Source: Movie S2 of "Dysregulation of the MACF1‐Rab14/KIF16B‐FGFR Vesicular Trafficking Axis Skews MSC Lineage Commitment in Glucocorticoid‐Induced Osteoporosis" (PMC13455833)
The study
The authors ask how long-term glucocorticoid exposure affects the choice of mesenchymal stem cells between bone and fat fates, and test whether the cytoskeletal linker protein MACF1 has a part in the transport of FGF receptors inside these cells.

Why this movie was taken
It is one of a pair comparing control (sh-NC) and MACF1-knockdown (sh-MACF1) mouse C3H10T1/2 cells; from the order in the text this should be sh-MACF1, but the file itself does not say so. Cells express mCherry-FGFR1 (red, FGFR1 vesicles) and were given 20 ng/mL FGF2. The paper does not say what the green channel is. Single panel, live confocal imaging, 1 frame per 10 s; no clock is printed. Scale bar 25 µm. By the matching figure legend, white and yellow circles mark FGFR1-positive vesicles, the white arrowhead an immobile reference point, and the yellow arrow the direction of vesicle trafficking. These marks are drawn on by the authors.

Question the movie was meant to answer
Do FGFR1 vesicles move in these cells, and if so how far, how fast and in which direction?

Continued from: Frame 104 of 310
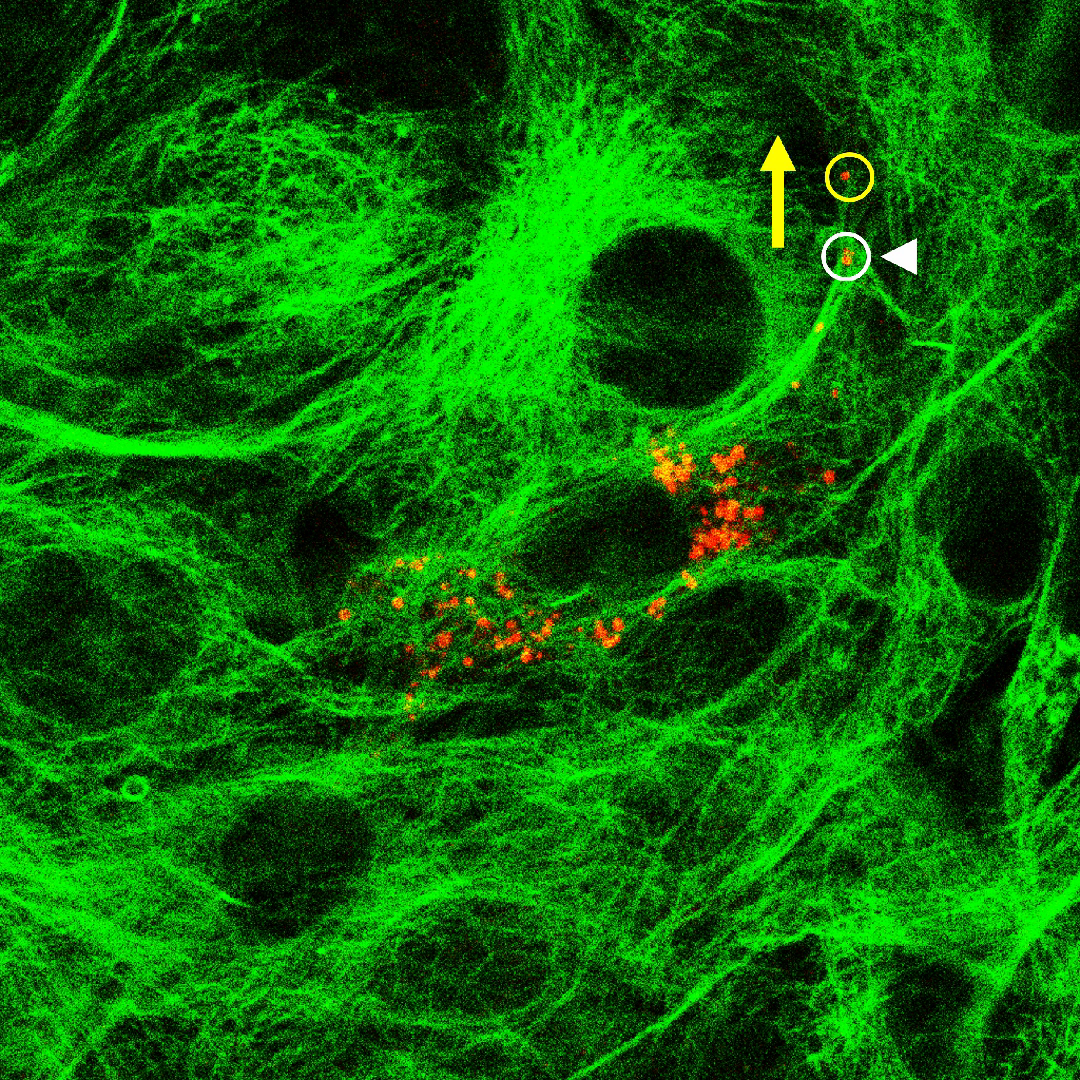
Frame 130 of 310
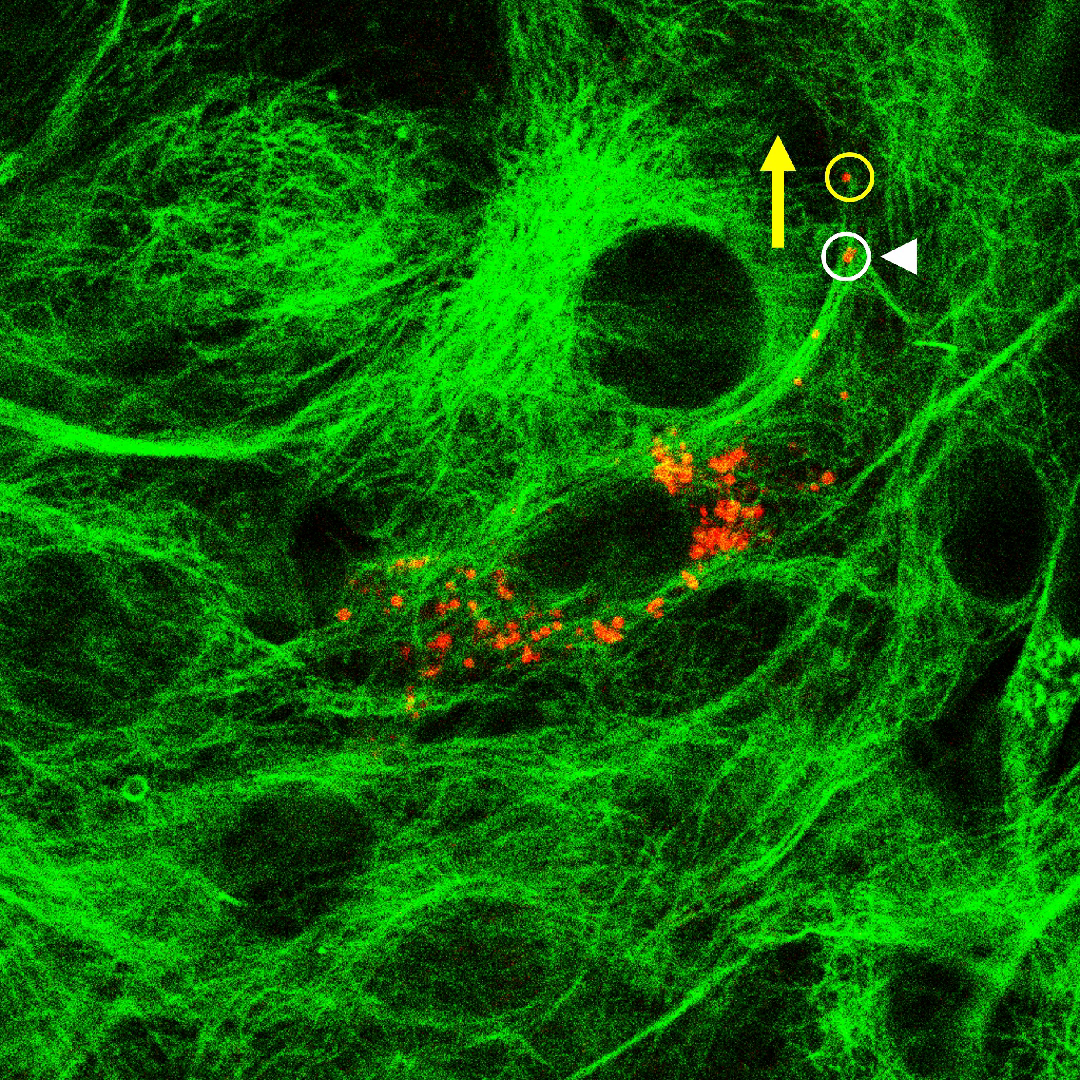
The FGFR1 vesicle travelling away from the larger perinuclear cluster is still moving in starts. It went about half a micrometre along its old course, then gained about 1 µm, now mostly sideways relative to the pool. If it is the same vesicle, the turn suggests a change of track or a bending filament.

On the curved bundle, the vesicle nearest the reference has slid about 0.7 µm inward in two steps in the same direction, while its neighbour has edged a few tenths of a micrometre outward. Their approach is hard to explain by the whole bundle shifting, so slow dynein-type transport gains support, though local flexing remains possible. The tracked vesicle makes no outward gain on the reference.

At the opposite nuclear pole, the outlying vesicle moved about 0.8 µm further toward the nucleus and then returned by as much, a round trip that fits opposing motors or an elastic tether. A small spot has appeared beside the bright fringe vesicle; it could have separated from it, arrived, or entered the focal plane. A short bright filament by the elongated nucleus stays in place throughout, so the tracks nearby are not all turning over, and both packed receptor pools largely stay put.

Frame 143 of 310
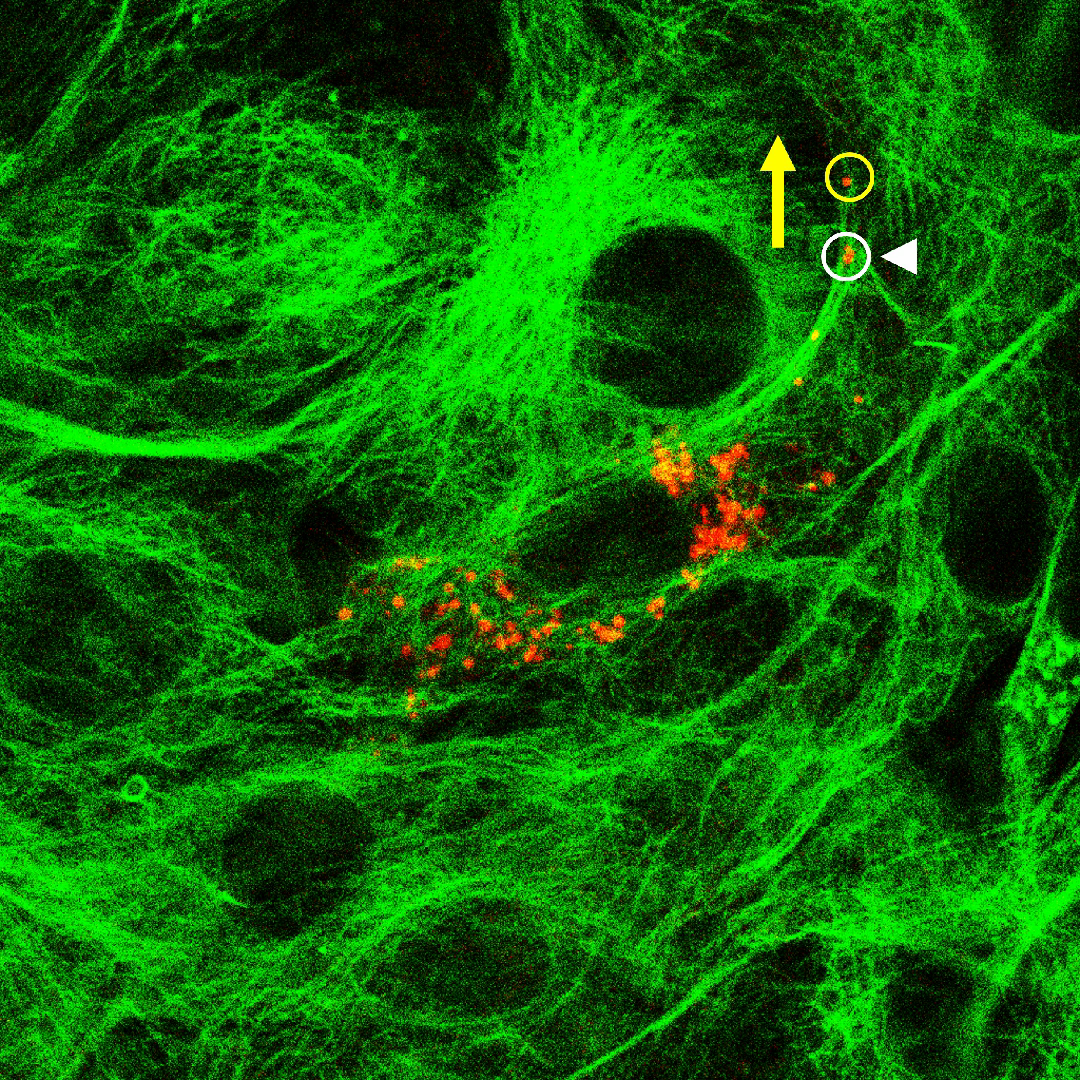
The FGFR1 vesicle travelling beyond the larger perinuclear cluster is still the clearest mover, gaining about 1.4 µm along the sideways course it had just taken. Continuing after the turn fits a switch to a crossing filament better than a passing bend of the old one, though no track can be resolved beneath it. Each exposure is repeated for 13 frames of the file, so this is a single 10 s step, an average of about 140 nm/s. Purified dynein and kinesin-3 run at roughly 1 µm/s between pauses (PMC10662051), so a motor engaged for a small part of the step would be enough.

Both vesicles on the curved bundle have stopped, so slow dynein transport there gains no further support. The tracked vesicle has moved about 0.4 µm toward the reference, against the arrow; so small a reversal fits tethered jiggling. The small spot beside the bright fringe vesicle persists, making brief focus flicker less likely, while the packed pools rearrange only locally.

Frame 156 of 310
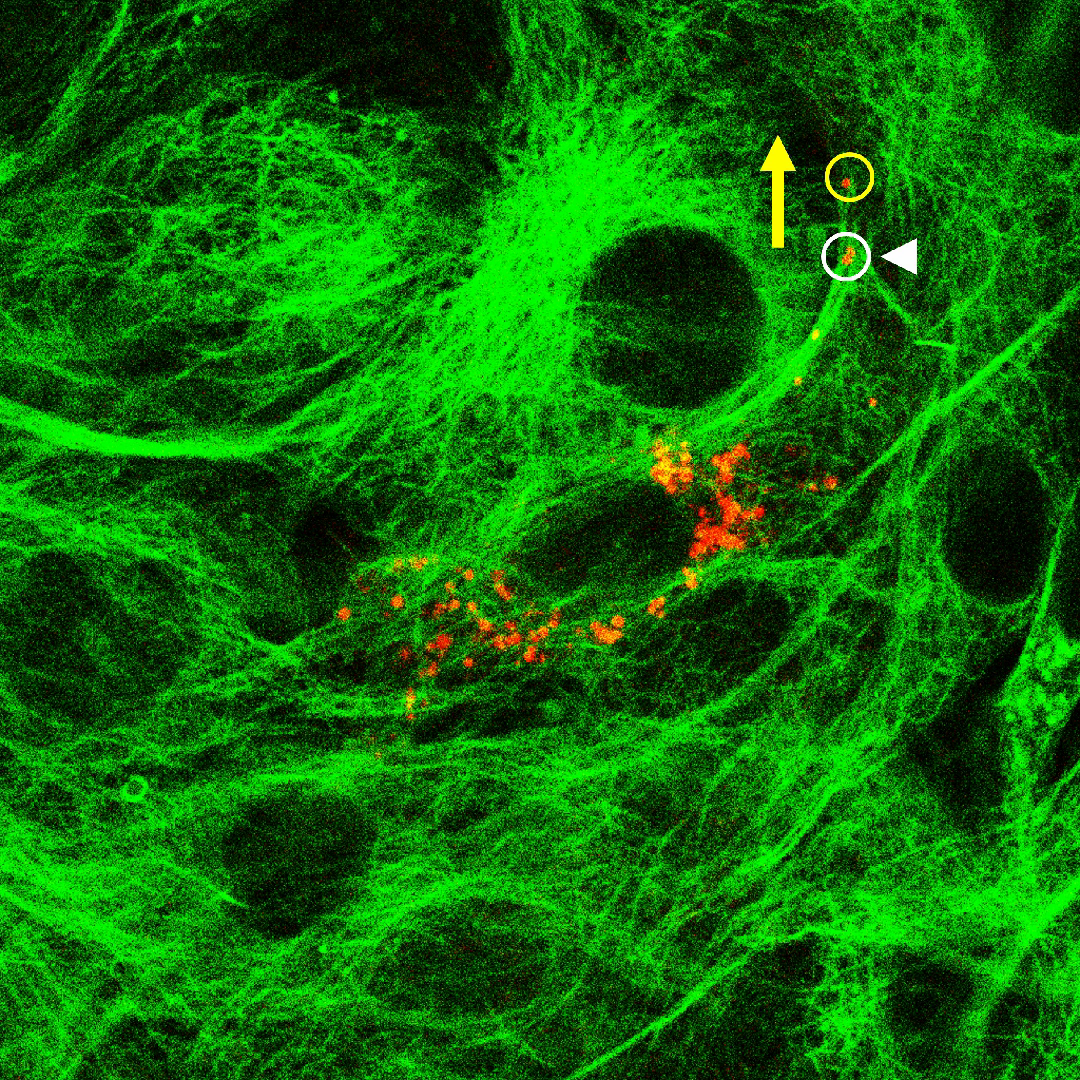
The FGFR1 vesicle beyond the larger perinuclear cluster keeps to its crossing course, gaining another 1.4 µm or so, as much as in the last 10 s step. It is heading for the thick straight bundle between this nucleus and the next. Two similar gains in a row, each near 140 nm/s, suit a motor that runs briefly and pauses. Drag by a slowly moving filament is a weaker explanation, since the vesicle is leaving its pool and nothing around it is carried along.

Nearby vesicles do not share this motion, so the cytoplasm is not moving as a whole. Both vesicles on the curved bundle remain stopped, and the tracked vesicle shows no gain on the reference. The bright fringe vesicle has shifted about half a micrometre while its small companion stays in place, so the two are separate, loosely held organelles. The packed pools and thick bundles otherwise persist, so movement depends on each vesicle's local attachment.

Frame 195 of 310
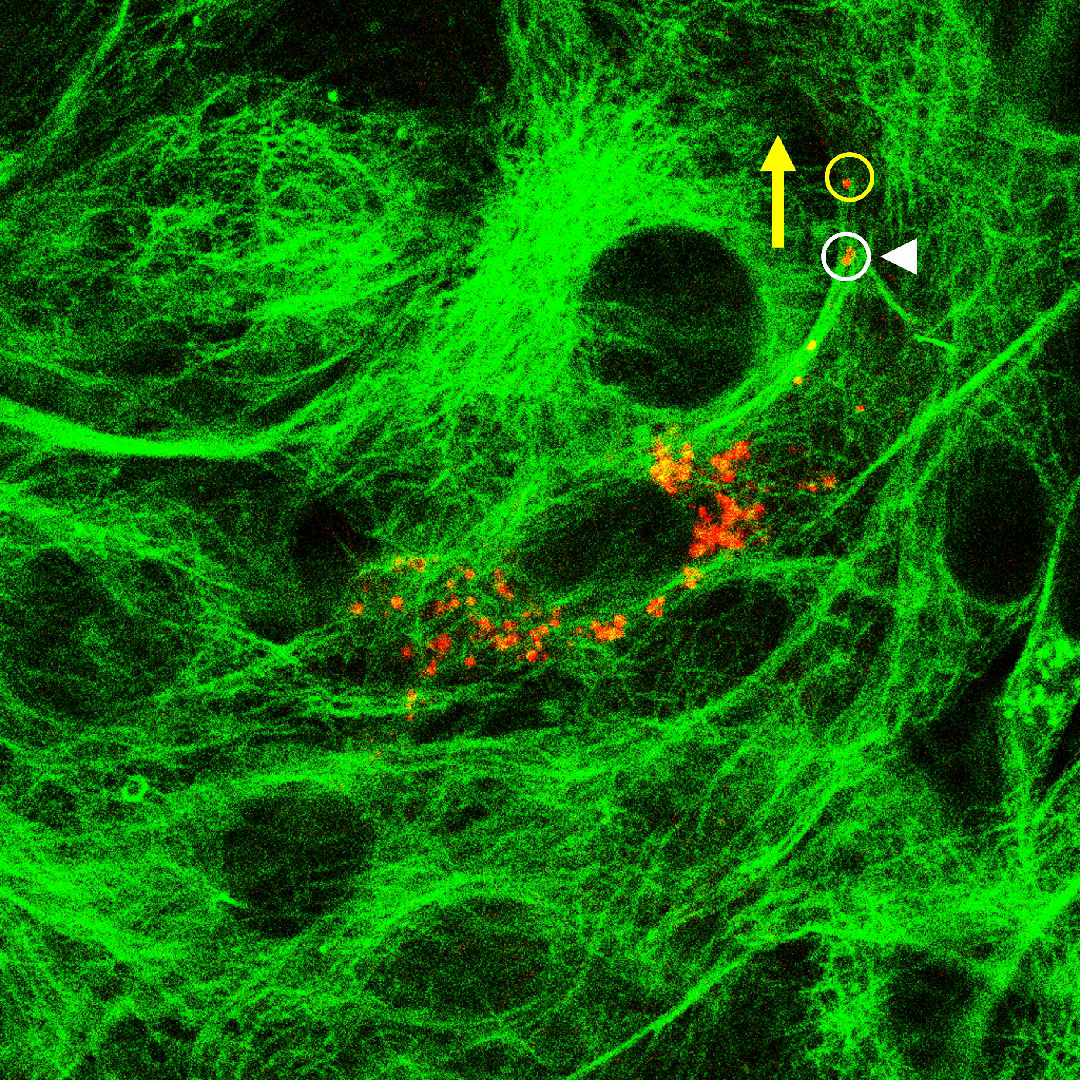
The FGFR1 vesicle beyond the larger perinuclear cluster has reversed: instead of reaching the thick straight bundle, it now lies about 1.3 µm back toward the curved bundle. If it is the same vesicle, this better fits a cargo carrying opposing motors or switching filaments than drag in one direction; vesicles carrying dynein and kinesin-3 reverse without any added regulator in a purified system (PMC10662051). A filament swinging back remains possible. The earlier image was held unchanged until this one, so only the net shift is known.

On the curved bundle, the vesicle nearest the reference has resumed moving inward, by about 1.1 µm, its largest step so far, while its neighbour held still. The stationary neighbour argues against the bundle sliding as a whole, so intermittent dynein transport gains support.

At the opposite nuclear pole, the outermost vesicle has come about 1.1 µm closer to the nucleus. The clearest movers are thus net inward or backward, while the tracked vesicle gains nothing along the arrow. Most of the packed pool stays put, so this is not cell-wide retraction.

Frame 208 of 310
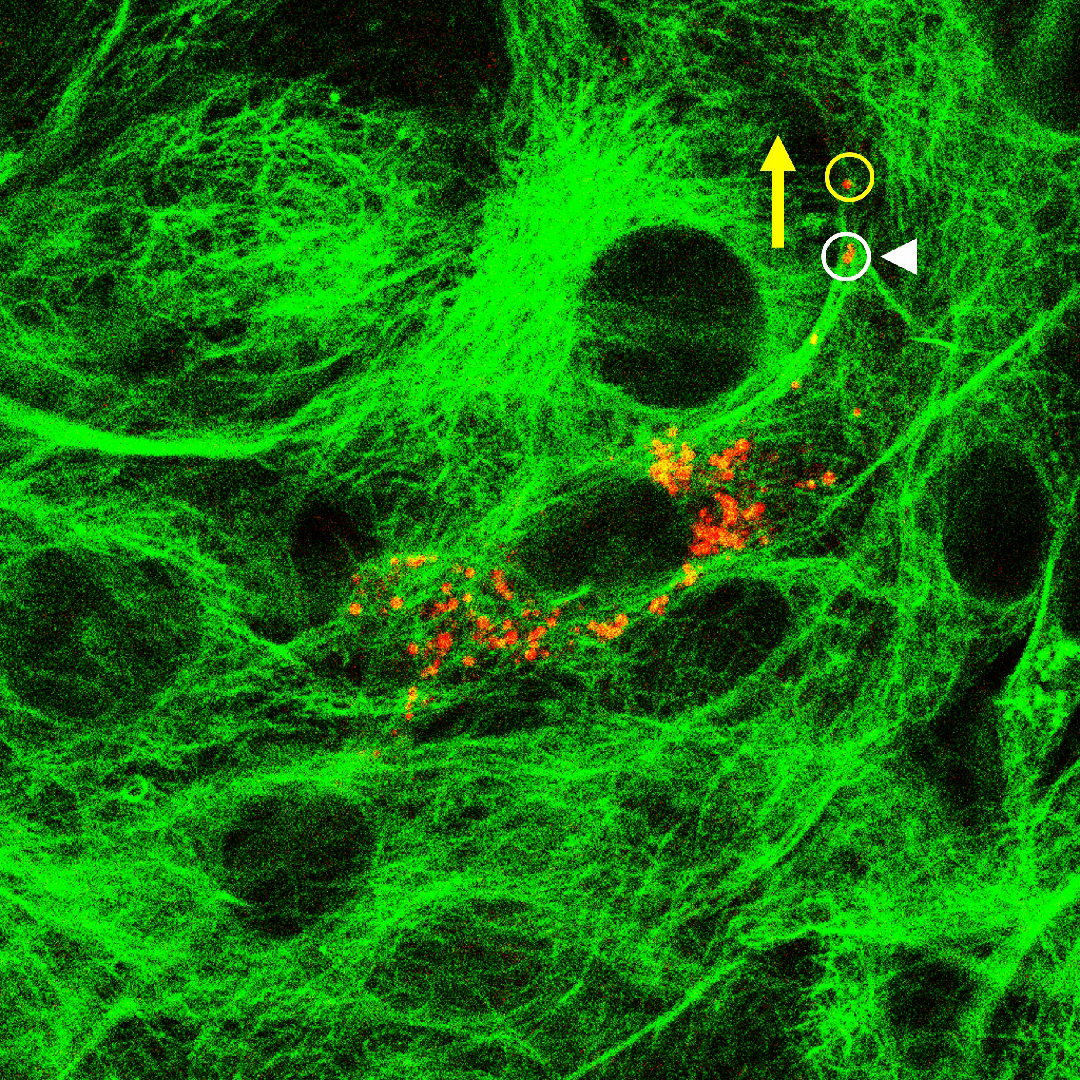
FGFR1 vesicles on the curved bundle have moved apart: the one nearest the reference has gone back outward by about half a micrometre, while its neighbour has slipped roughly 0.5 µm inward. Each has undone part of its earlier progress, so steady dynein transport of the first vesicle, which I favoured, now looks less likely. Opposing motors with frequent reversals, or loose tethering on a flexing bundle, fit better.

The vesicle beyond the larger perinuclear cluster has shifted only about half a micrometre further back and is slowing after its reversal. At the opposite nuclear pole, the outermost vesicle has stopped, and a small spot above it is now distinct, either arriving or entering focus. The tracked vesicle lies about 0.2 µm nearer the reference, continuing a slight creep inward, against the arrow, that has brought it about 1 µm closer since frame 104.

The filament network has changed more over this step than between the previous exposures, so longer than 10 s may have passed and these shifts are minimum estimates of what the vesicles did. The short bright filament beside the elongated nucleus persists, and the packed pools stay put throughout.

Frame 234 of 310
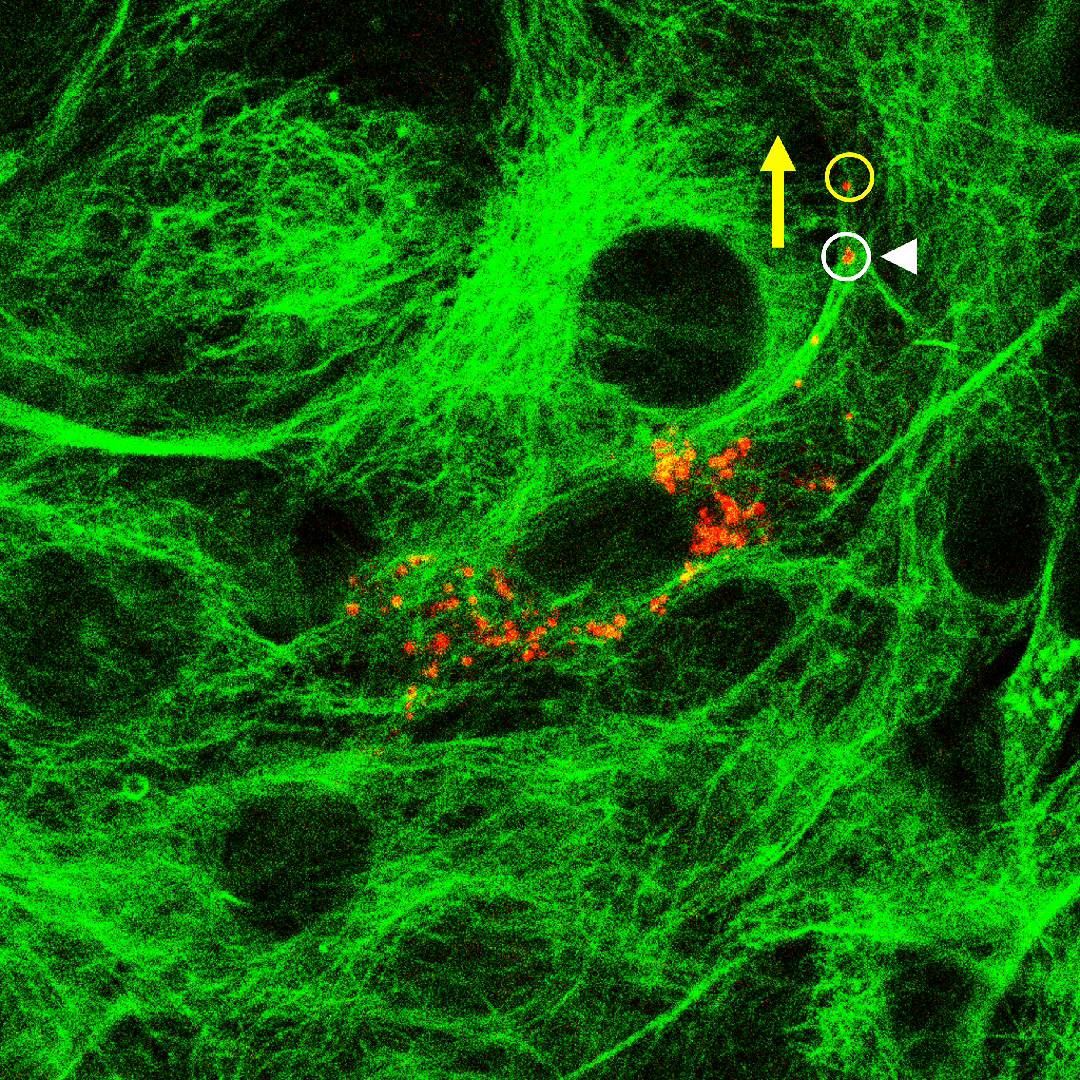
FGFR1 vesicles on the curved bundle are shuttling rather than travelling. The one nearest the reference slid about 0.8 µm inward, then returned almost to where it began, while its neighbour crept only about 0.3 µm outward. A full round trip weakens steady dynein transport further and fits opposing motors or an elastic tether that pulls the vesicle back.

The vesicle beyond the larger perinuclear cluster crept about 0.3 µm, then moved about 0.6 µm further back toward the curved bundle. This extends its reversal, so a switch in motor or track is plausible, though a slowly shifting filament could also carry it. The bright fringe vesicle has dimmed by about a quarter, more than the packed pools, so it has probably sunk slightly out of focus.

The tracked vesicle came in to about 6.3 µm from the reference, its closest, then eased back to about 6.7 µm, so it makes no net gain along the arrow. It sits on a faint strand continuing from the curved bundle, and its small swings fit a tethered vesicle. The short filament beside the elongated nucleus is unchanged.

